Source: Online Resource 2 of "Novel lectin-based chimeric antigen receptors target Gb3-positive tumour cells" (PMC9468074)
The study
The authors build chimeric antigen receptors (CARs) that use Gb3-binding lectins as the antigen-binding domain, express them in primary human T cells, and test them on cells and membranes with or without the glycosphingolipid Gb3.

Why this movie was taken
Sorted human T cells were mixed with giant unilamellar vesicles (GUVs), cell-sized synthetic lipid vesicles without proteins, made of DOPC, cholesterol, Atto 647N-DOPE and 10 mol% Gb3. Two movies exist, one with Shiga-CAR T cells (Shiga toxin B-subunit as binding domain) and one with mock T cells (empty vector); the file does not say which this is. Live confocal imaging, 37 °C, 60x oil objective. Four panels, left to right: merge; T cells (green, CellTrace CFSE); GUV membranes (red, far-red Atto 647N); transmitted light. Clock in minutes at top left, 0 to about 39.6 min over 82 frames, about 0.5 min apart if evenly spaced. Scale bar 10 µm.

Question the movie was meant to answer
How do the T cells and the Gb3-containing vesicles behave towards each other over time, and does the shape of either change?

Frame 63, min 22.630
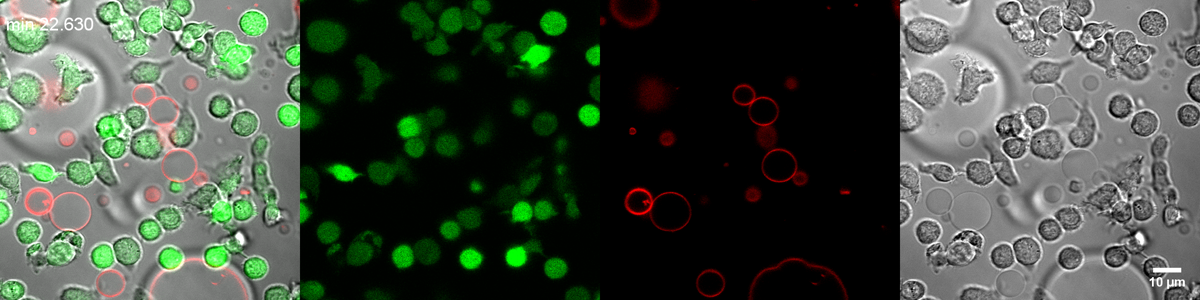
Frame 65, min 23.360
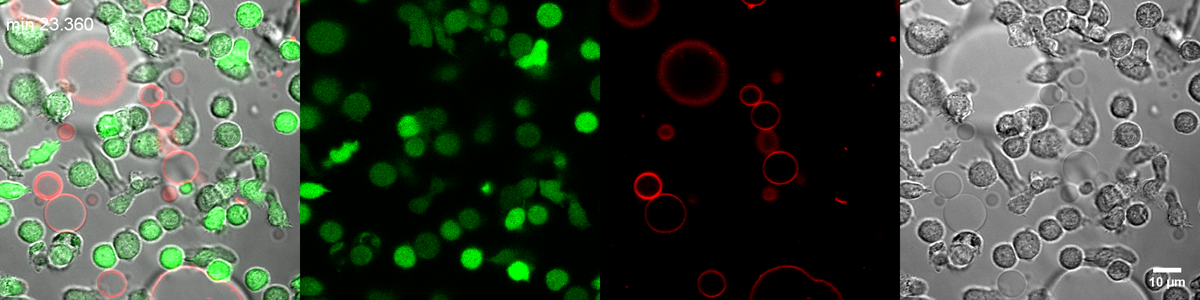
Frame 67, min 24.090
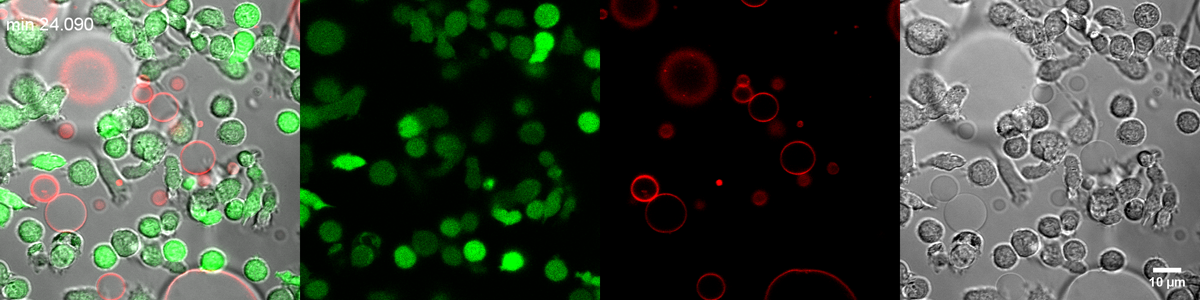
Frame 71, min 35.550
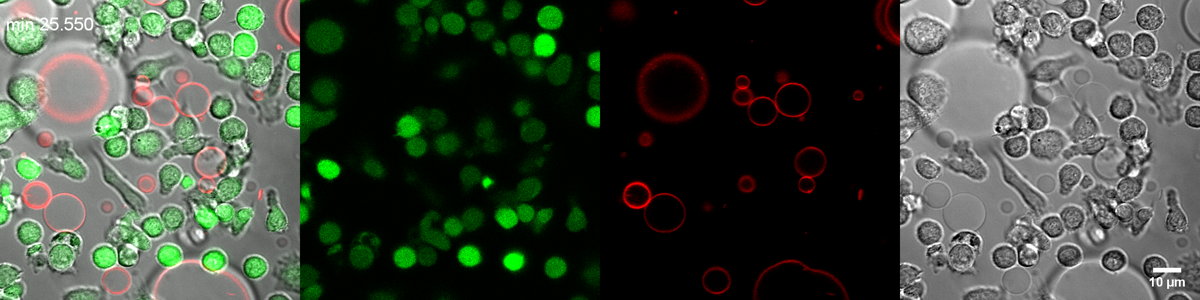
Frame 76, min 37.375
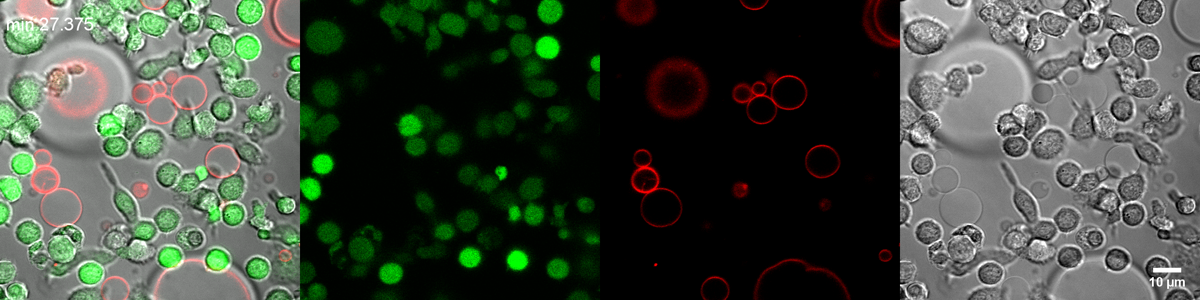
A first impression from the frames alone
A neighbour holds its position without touching the vesicle, an internal control against adhesion. Seen: this cell is round in the close-ups from frame 63 to 82 and shifts by only about 2 µm (my reading of the sheets) over about 7 min, although it appears separated from the rim. The round pair left of the seated cells is similarly steady through most of the movie. The left seated cell was already round and nearly still around frame 17, before the vesicle drifted to it. Inference: staying put beside the vesicle need not mean Gb3 binding, because some T cells on this glass are simply round and stationary. This weakens the notes' argument that holding position among motile neighbours fits adhesion. The dent and its timing then become the stronger evidence.

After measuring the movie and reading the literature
Round T cells stay put without vesicle contact
In two movies, no difference was detected in how far round T cells moved when touching or away from a synthetic Gb3 vesicle, and cells beside a vesicle usually stayed fixed when it shifted, so staying beside a vesicle is not by itself evidence of binding.

The question is whether a T cell that stays beside a Gb3 vesicle is bound to it. Two limits come first: a single focal plane cannot prove that a cell is not touching, and there is one movie per condition and no Gb3-free vesicle.

The round neighbour is there. Over frames 63-82 (6.9 min) it shifts 0.8 µm net, with its edge mostly 2-4 µm outside the rim. But as a control it is weak. It landed only at frames 57-59, made a 4 µm excursion in step with the rim (r=0.67) and the right seated cell (r=0.76) while three other round cells did not, and its frame steps are larger than those of the seated cells. A crawling cell with a strand to it is the likely cause. The left seated cell was round early but then travelled about 13 µm.

The wider point has better support. With one value per track, 13 contacting and 34 non-contacting round tracks in the Shiga movie moved 1.39 and 1.28 µm per 1.8 min (difference CI -0.77 to +1.07, p=0.78); 5 of 13 and 13 of 34 moved under 1 µm. No difference is detected, but the interval allows a moderate one. The measure does separate round from elongated cells.

A further test asked whether cells follow a vesicle that shifts. In the Shiga movie the cell followed by more than half in 1 of 12 episodes (8 track labels), in mock 1 of 6 (2 cells). Several are near neighbours rather than clear contacts. In the clearest mock case a cell stayed within 0.65 x 0.47 µm SD for 37 frames while its vesicle ranged 17 x 11 µm and then left.

Against this reading: contacting Shiga tracks lasted longer (30 against 13 frames, p=0.04, 7 and 21 tracks), and mock contacting tracks tended to move less (p=0.05-0.13, 6 tracks). The right seated cell stayed overlapped with the rim through a 4.5 µm shift, but the left one came off by up to 4 µm and returned, so seated cells split 1 to 1.

What is seen is displacement; what holds the cells, glass or rest, is untested. The paper reports contact area and deformation, not residence. Round, inactive T cells and antigen-independent pauses are known (PMC8100528, PMC5747518). This is a useful caution of a familiar kind. It leaves the dent, which I did not quantify, as the better line of evidence; co-movement, my own earlier candidate, did not separate the conditions.

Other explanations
1. The neighbour touches the vesicle out of plane (about 20%). For: the rim is broad and lies inside the transmitted-light dark band; the cell moved with the rim at f62-72. Against: little or no red around it in most frames, but transient red at f61, f65 and f78; gap 12.7 px at f64. The needed test, a z-stack, does not exist.
2. The shared motion at f63-68 comes from the crawling cell pushing the vesicle and dragging or stirring the neighbour (about 65%). For: crawler and thin strand seen, distant cells unmoved. Against: one event, no force measurement.
3. Stage drift or repeated frames (<3%): three other round cells did not follow; no repeated frames.
4. The seated cells are nevertheless adherent (about 60%). For: the right seated cell (1 of 2) kept overlapping the rim while the rim top moved about 12 px (4.5 µm); dents. Against: the left one (1 of 2) came off by up to 4 µm at f66-68 and returned; at f45-63 both had smaller SD in the lab than relative to the vesicle, though that vesicle fit is noisy; a crawler may have pushed the right cell. A receptor block or Gb3-free vesicles would be needed; neither is in the movies.

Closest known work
Nearest: PMC8100528 (opened in part): human CD8 T cells sorted into scanning, dancing, poking and round, the round ones less active and stable. Same phenotype; there on neural cells and read partly as synapse-like.
PMC9468074 (opened): same movies, mock cells also near GUVs; no residence comparison.
PMC5747518 (opened in part): human T cells pause in vitro without extrinsic contact or antigen; differs in confined, motile cells.
PMC8231826 (opened in part): integrin GUVs with a ligand-free non-adhering control; no T cells.
PMC4288473 (opened): CAR T motility in nanowells; no vesicles.
Left as new: only the numerical check, in these two movies, that residence and following a vesicle do not mark binding.

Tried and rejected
Circle fits to the lower Shiga vesicle were unstable (radius 43-58 px; diverged), so rim-top position and pixel distance to red were used; rim gaps printed in a check are void. The first mock fit was saturated and replaced (radius 39.5-40.5). Watershed lost overlapped bright cells; re-tracked by template and centroid. The first contact test used pooled windows (0.90 v 0.85 µm, p=0.97), which treats windows of one cell as independent; replaced by per-track medians. My earlier claim that co-movement is a binding signature was tested in a check and went against: 1 of 12 Shiga and 1 of 6 mock episodes; lowered from 0.3 to 0.15. Sphere geometry for out-of-plane contact was not decisive.

